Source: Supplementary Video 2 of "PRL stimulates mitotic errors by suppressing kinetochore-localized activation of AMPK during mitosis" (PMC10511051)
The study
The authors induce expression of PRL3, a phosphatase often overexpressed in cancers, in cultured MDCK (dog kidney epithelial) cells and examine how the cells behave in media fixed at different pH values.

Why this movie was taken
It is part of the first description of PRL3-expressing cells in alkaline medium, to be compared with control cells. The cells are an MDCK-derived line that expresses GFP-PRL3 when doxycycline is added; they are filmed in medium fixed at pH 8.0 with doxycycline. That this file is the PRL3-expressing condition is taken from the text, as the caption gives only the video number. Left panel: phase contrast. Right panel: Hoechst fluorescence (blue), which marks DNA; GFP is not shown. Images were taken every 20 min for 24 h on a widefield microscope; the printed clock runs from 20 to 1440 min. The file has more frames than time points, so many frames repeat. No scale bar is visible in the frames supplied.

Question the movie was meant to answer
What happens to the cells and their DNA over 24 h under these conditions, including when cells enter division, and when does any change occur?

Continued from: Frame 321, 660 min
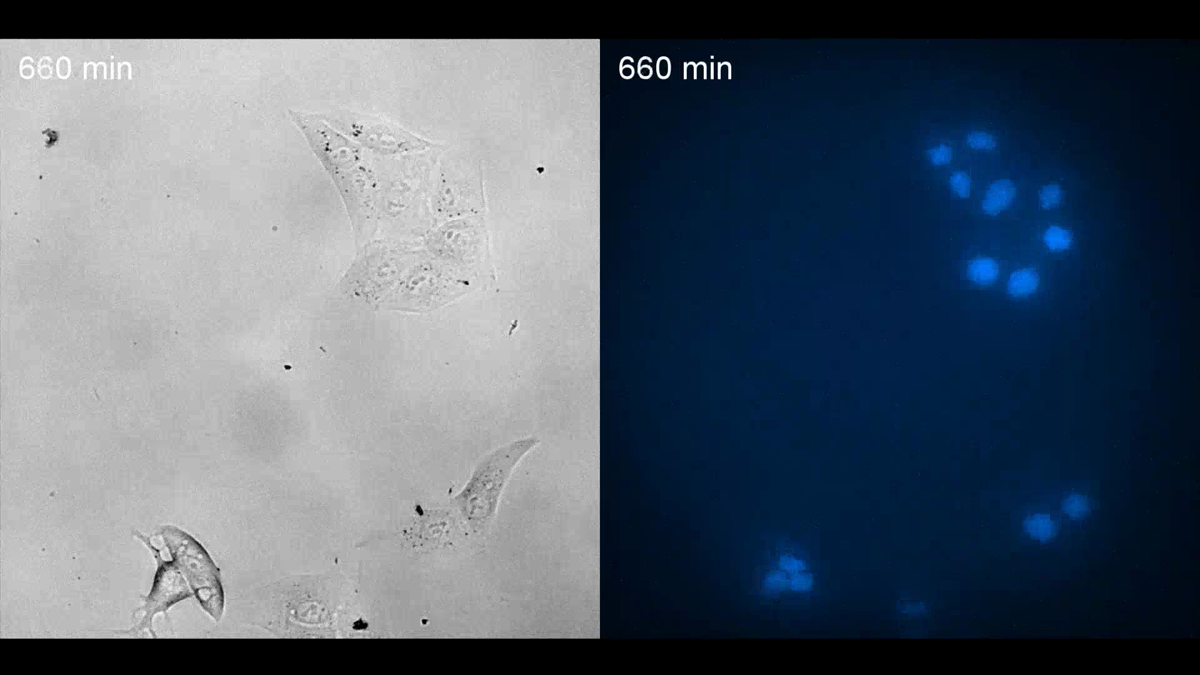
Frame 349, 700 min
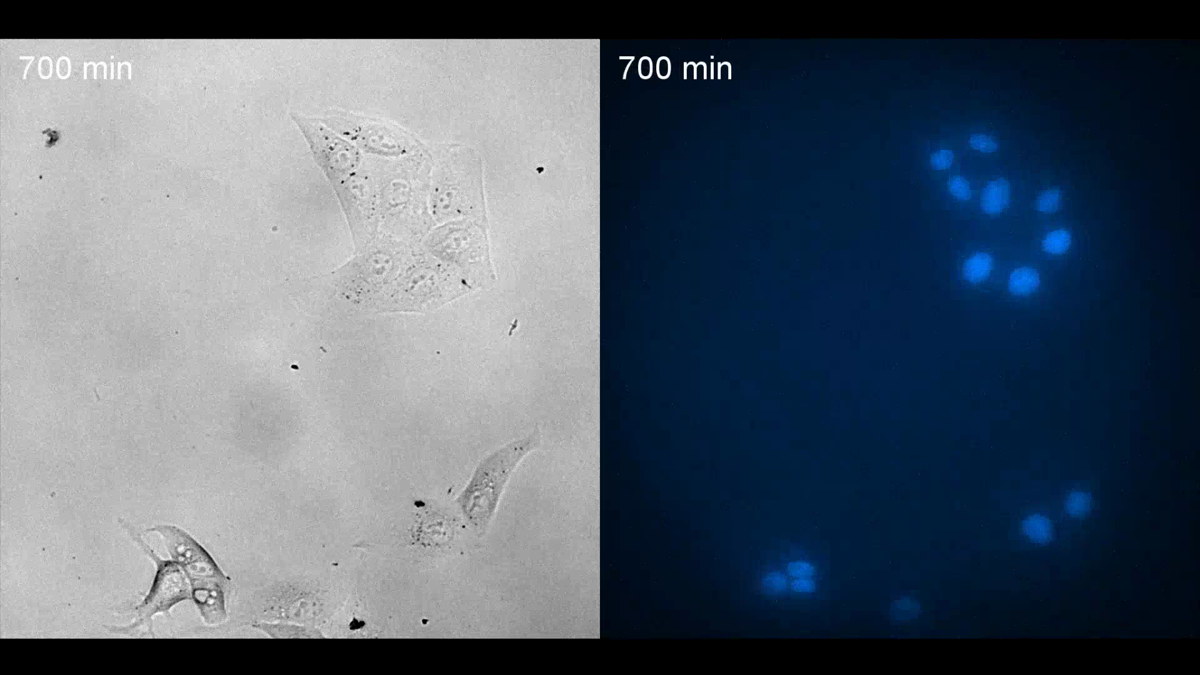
The three-cell island stays contracted but rearranges instead of detaching or dying. The upper nucleus shifts down toward the lower right one, and together they separate slightly from the left nucleus, so the cells remain motile and mechanically coupled. The contracted lower left cell extends its thin arm farther out, probably by crawling along the substrate, and the small spaces between that arm and the upper cell merge into one open gap. Rounded clear spaces now sit beside nuclei within the upper and lower right cell bodies, including one already visible at 660 min. Vacuoles are therefore likely for these, whereas the space beside the arm is a gap between cells. Swollen endosomes or lysosomes are possible sources, but neither is labelled.

The upper island keeps eight interphase nuclei and its contacts. Its lower left cell pushes a thin edge outward as its nucleus moves slightly the same way, probably ordinary crawling. The pair's nuclei drift slightly apart. No nucleus condenses or fragments anywhere, so vacuolation and compaction occur here without visible mitotic entry or nuclear breakdown.

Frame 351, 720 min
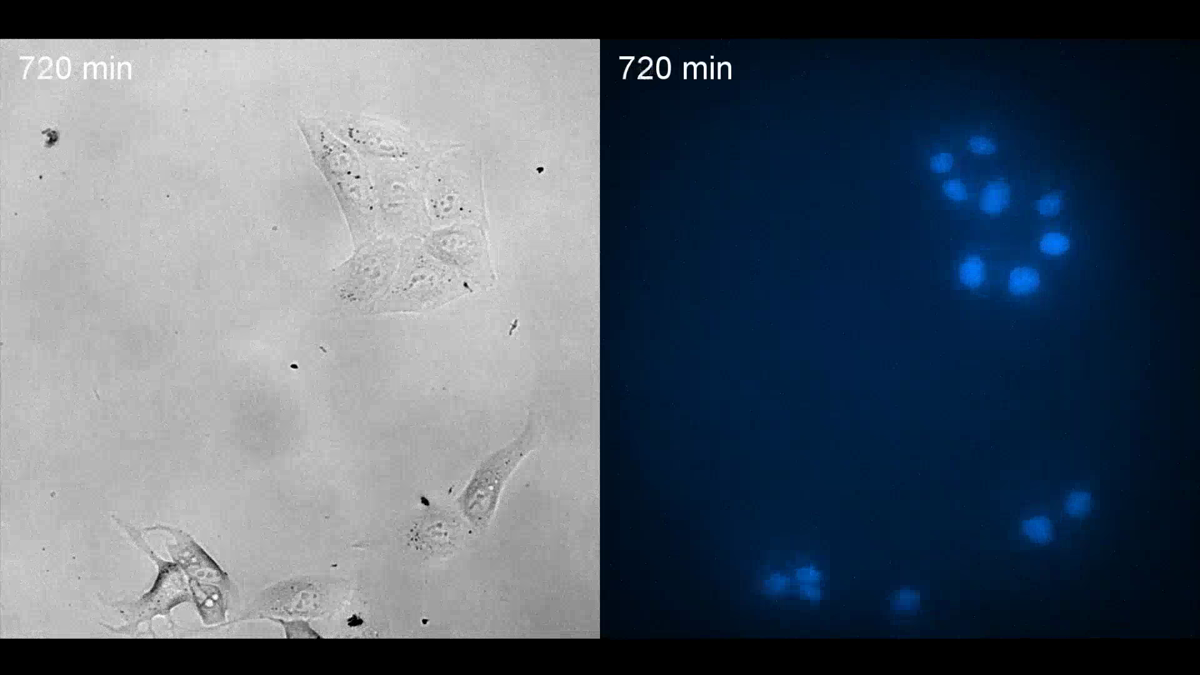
The contracted state now seems to reach the fourth group at the field edge. Its visible cell was flat and faint at 700 min; by 720 min it is denser and sharply outlined, with a tapered extension toward the three-cell island and a dark neighbour below. Its nucleus moves slightly inward with the body, so displacement into view explains part of the change, but probably not the new density. The two groups may be responding alike, or contact between them may matter; neither can be decided here.

In the three-cell island, the upper and lower right nuclei move together away from the left one, whose cell reaches farther along its thin arm and tails. Tension is therefore probably stretching the contact between them. Clear vacuole-like spaces persist in the two right-hand bodies, and the scalloped outlines along the left cell's lower margin look like edges pulled inward between retraction fibres, as expected for a contractile cell held at a few points. The upper island, still eight interphase nuclei, and the pair barely change. No nucleus is mitotic or fragmented.

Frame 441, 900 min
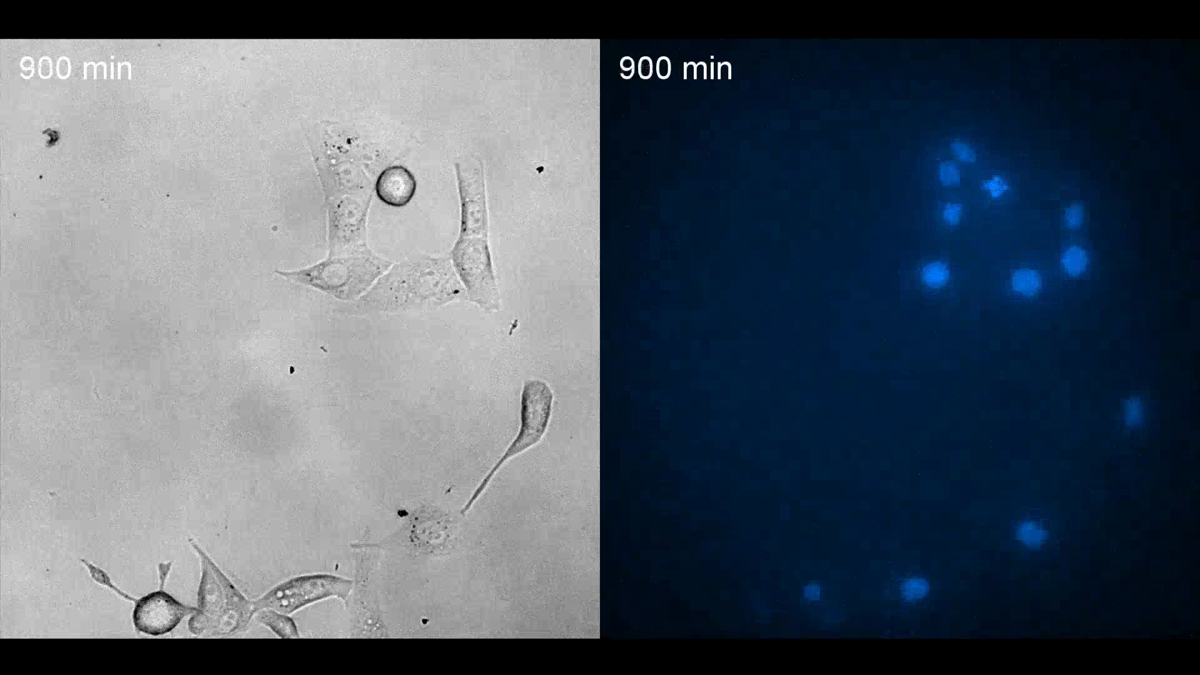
The large central cell of the upper island enters mitosis but does not finish it. It rounds up between 780 and 800 min as its DNA compacts. From 840 to 900 min it stays a smooth sphere with irregular, cross-shaped chromatin, though the two earlier mitoses separated their DNA within about 40 min of the last flat interphase frame. Possible causes are unaligned chromosomes or a multipolar spindle holding the spindle checkpoint on; early death is less likely without blebbing. Its departure leaves a hole that the neighbours do not close. They narrow into tense strands, opening the sheet into an arch, so compaction is no longer confined to the lower groups.

At the field edge, the fourth group's lower cell becomes a smooth, refractile dome by about 760–780 min and flattens again by about 860 min. That could be a division or a mitotic exit without division; too little DNA is in view to tell. Its upper neighbour narrows, joins the three-cell island and contains clear vacuoles. That island's lower left cell rounds by 900 min on beaded retraction fibres, its nucleus too faint to read. In the pair, the tapered cell crawls away, trailing a long tether, while its neighbour stays flat.

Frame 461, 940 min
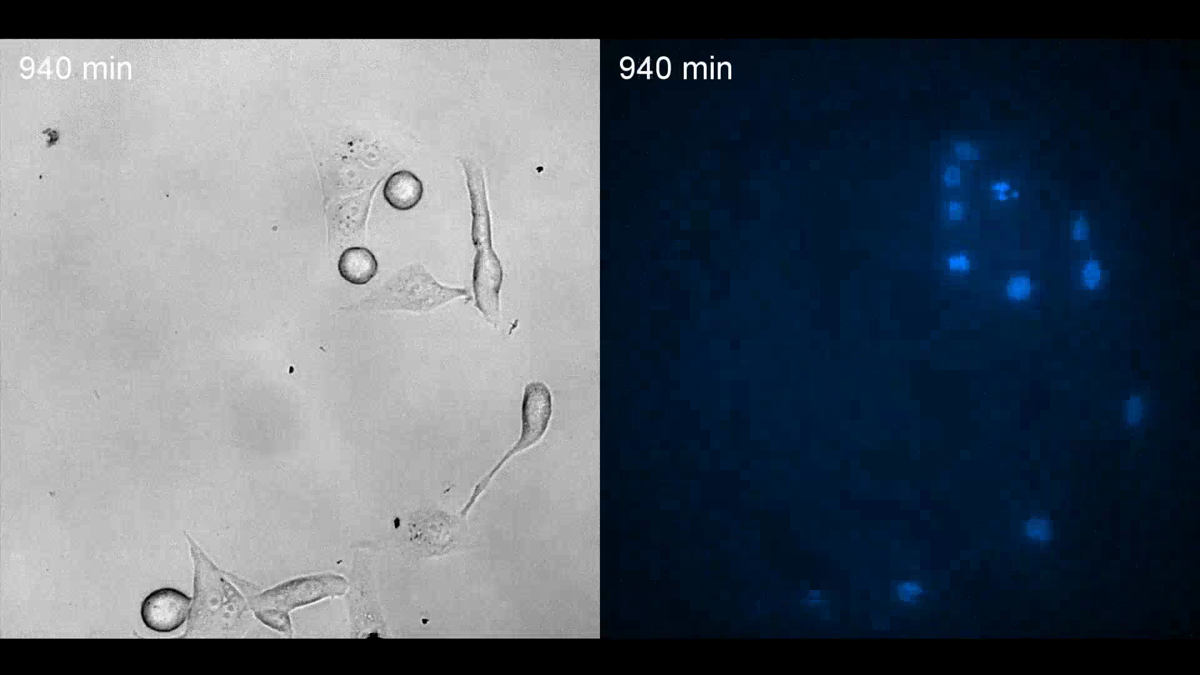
A second cell of the upper island, the lower left one, enters mitosis while the first still cannot finish. The new cell pulls in its flat edges to a lemon shape by 920 min, its nucleus still rounded, and by 940 min is a smooth sphere with DNA compacted into a short, uneven block, probably prometaphase or metaphase. Its large nucleus had not divided earlier in the movie, so mitotic entry remains possible at pH 8.0.

The first rounded cell has now gone about 140 min without dividing. Its cross-shaped chromatin breaks into clumps with a small separate piece, fitting scattered chromosomes or a multipolar spindle better than a tight plate. The smooth, intact sphere still argues against apoptosis, though DNA shape alone cannot exclude it.

Rounding pulls the lower left cell off its lower neighbour, so the arch opens, and the two right-hand cells narrow further. In the lower group, the round cell loses its beaded fibres by 920 min, leaving little visible substrate hold; its faint DNA remains unreadable.

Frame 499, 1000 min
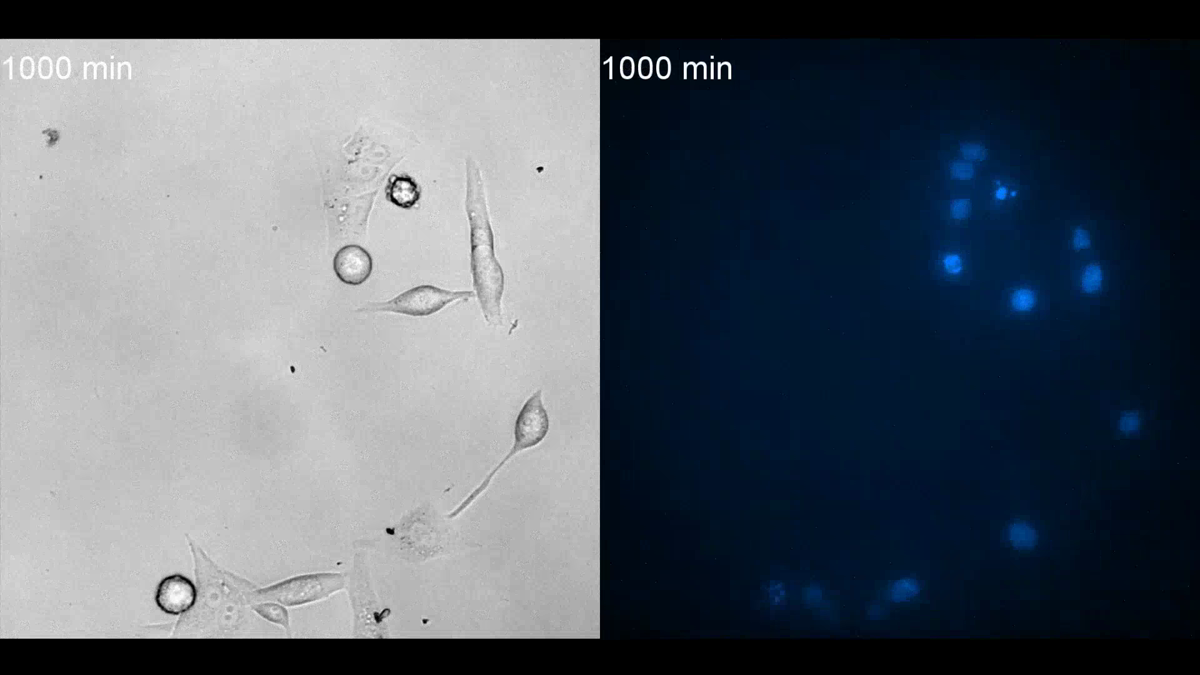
The first arrested cell now dies without dividing, about 180 min after it rounded. It is still a smooth sphere at 960 min, but by 980 min it has shrunk and its surface has become dark and knobbly, with its DNA collapsing to one small bright mass and separate fragments. Abrupt shrinkage, blebbing and DNA compaction fit apoptosis during prolonged mitosis, although no caspase marker confirms it.

The lower group's round cell probably follows: it stays smooth through 980 min, then shrinks and darkens by 1000 min, when its faint DNA becomes a scatter of specks. Because its chromatin was unreadable before, whether it died from mitosis is unknown. The second arrested cell remains a smooth sphere, its DNA a compact, notched mass that changes shape without separating, so it too is now slower than the early divisions.

The upper island's lower cell contracts from a flat triangle to a spindle, mostly by 980 min; its nucleus stays rounded and unfragmented, so shape loss can precede any visible DNA breakdown.

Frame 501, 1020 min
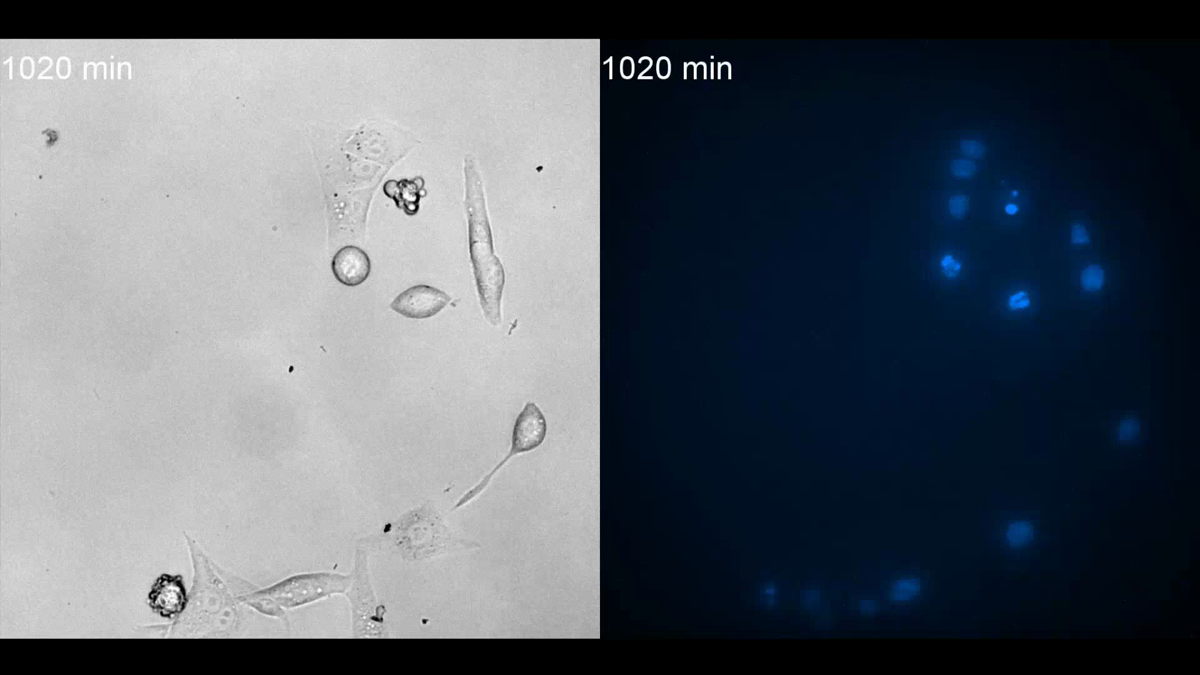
A third upper-island cell now enters mitosis, the lower one that contracted earlier. Between 1000 and 1020 min it lets go of its right-hand neighbour and shortens from a spindle to a lemon, while its diffuse chromatin condenses into bright clumps around a darker slit. Without a furrow, this fits prometaphase better than separating chromosomes. Its earlier contraction may therefore have been partly preparation for mitosis, so it is weaker evidence for independent shape loss than I suggested.

The second arrested cell stays a smooth sphere about 100 min after it began rounding, but its DNA loosens into uneven clumps, probably chromosomes failing to hold a plate; early breakdown is possible.

Both dying cells progress: the first splits into a cluster of large blebs with its DNA in a small round ball and fragment, and the lower cell becomes knobbly as its DNA specks coalesce. This strengthens the case for apoptosis in both. Other nuclei show no clear mitotic or fragmented DNA, so the neighbours have not collapsed together.

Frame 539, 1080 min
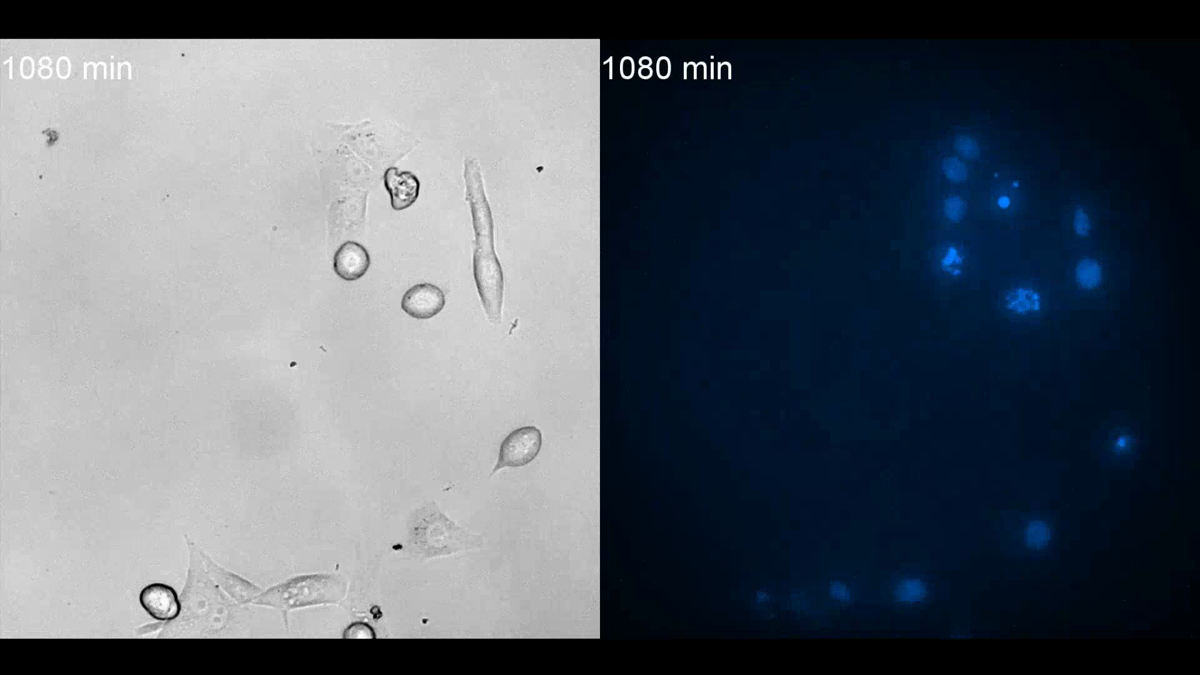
More cells now round up while the upper island's two mitotic cells still fail to divide, so the defect probably lies in completing mitosis rather than entering it. The third mitotic cell becomes nearly oval and gathers its chromosomes into a ring by 1040–1060 min, probably a prometaphase rosette seen end-on, but by 1080 min they scatter into many clumps without a furrow. Loss of spindle organisation or of sister cohesion could do this. The second cell's clumps spread at 1060 min and partly regroup by 1080 min, about 160 min after rounding began; this reversible movement argues against terminal DNA collapse.

In the pair, the travelling cell withdraws its long tether and rounds, then its DNA shrinks to a small bright mass by 1080 min. Its smooth surface favours mitosis, but pyknosis is possible. Another cell, at the lower group's field edge, rounds by 1060 min, its DNA unreadable.

The two dead cells' blebs merge. The lower one's smoother outline probably reflects late membrane swelling, not recovery, because its DNA remains fragmented.

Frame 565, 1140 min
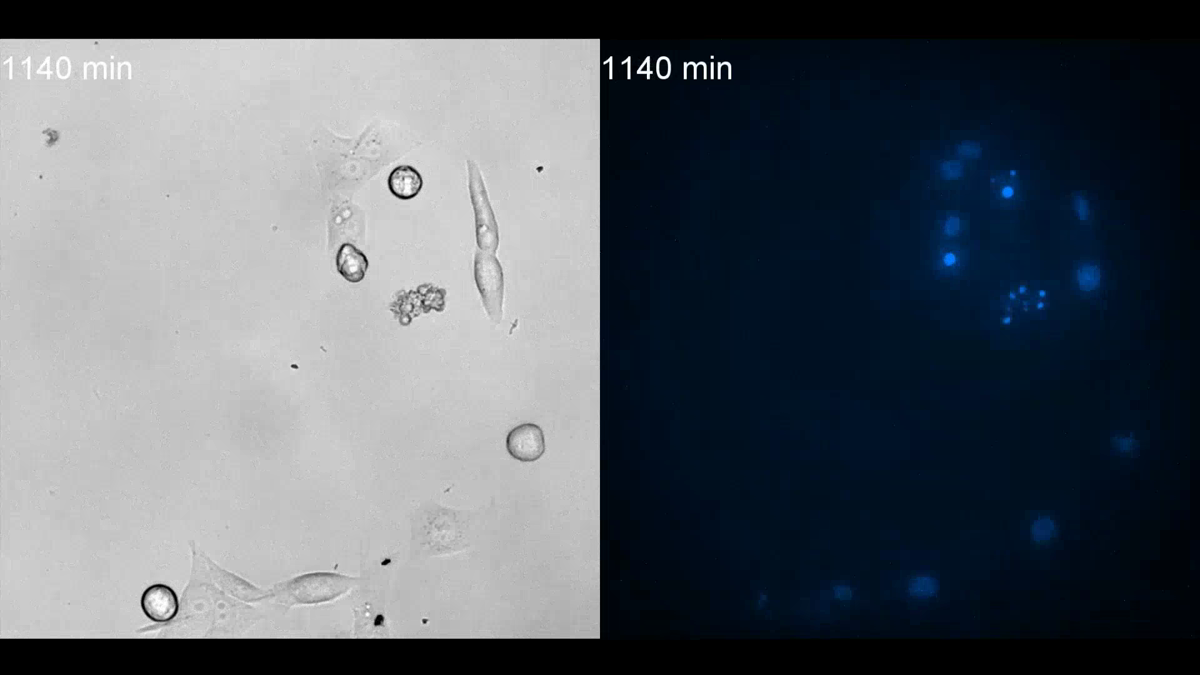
The third mitotic cell overrides its block and attempts division with badly organised chromosomes, then dies. About 80 min after it rounded, a furrow splits it into two lobes by 1100 min, but its scattered chromatin falls into two ragged clusters with DNA between them, suggesting bridging or lagging chromosomes. The lobes begin flattening at 1120 min while the DNA stays clumped; by 1140 min both have broken into blebs holding separate bright DNA balls, as in apoptosis. The defect is therefore not solely an inability to leave mitosis.

The second cell never furrows. It blebs abruptly by 1120 min, about 200 min after rounding, as its chromosomes collapse into one compact mass. The first dead cell swells into a smooth sphere, probably secondary necrosis.

The pair's rounded cell loses its tail, but its DNA becomes dimmer and more spread, so pyknosis at 1080 min now looks unlikely. The field-edge cell flattens by 1140 min, perhaps after division or mitotic slippage; its DNA is unreadable. Clear vacuole-like spaces, already faintly present near 980 min, enlarge in the lowest of the upper-left survivors, whose nucleus stays intact.

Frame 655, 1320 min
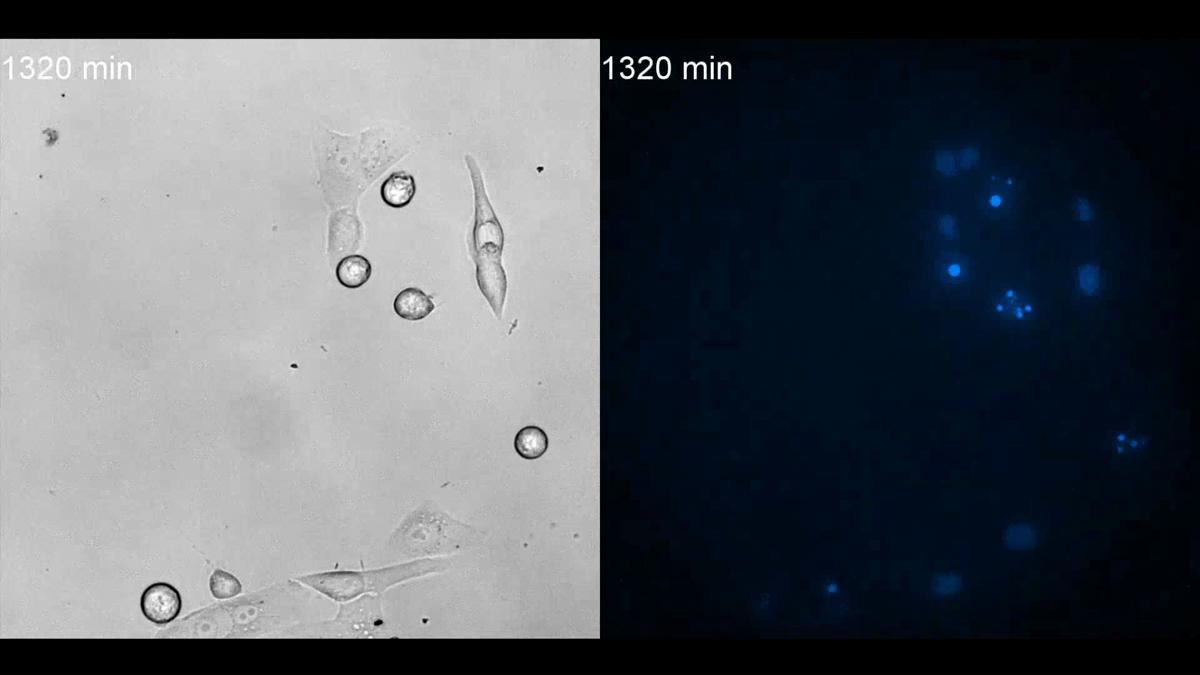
Death now spreads beyond cells seen entering mitosis, while no new mitotic figure appears. The pair's rounded cell never divides successfully: by 1160 min, about 100 min after rounding, it breaks into large lobes and blebs with its DNA in pieces, then it swells into a smooth sphere by 1240 min. In the lower group, the pointed cell instead dies from a flat shape. It retracts to a jagged, beaded remnant by 1260 min with its nucleus not yet collapsed, then shrinks to a knobbly body with one bright DNA dot by 1280 min. No mitotic rounding is visible, so mitotic failure is probably not the only route to death.

The second and third cells' remains also swell into smooth bodies with their DNA still collapsed, fitting secondary necrosis.

Survivors remain motile: the pair's flat cell and the lower spindle cell extend toward each other. In the upper island's right-hand cells, a clear space enlarges near their contact, probably a vacuole, though a trapped fluid pocket is possible. The vacuoles of the lowest upper-left cell instead shrink and are nearly gone by about 1280 min, so vacuolation can reverse without death.

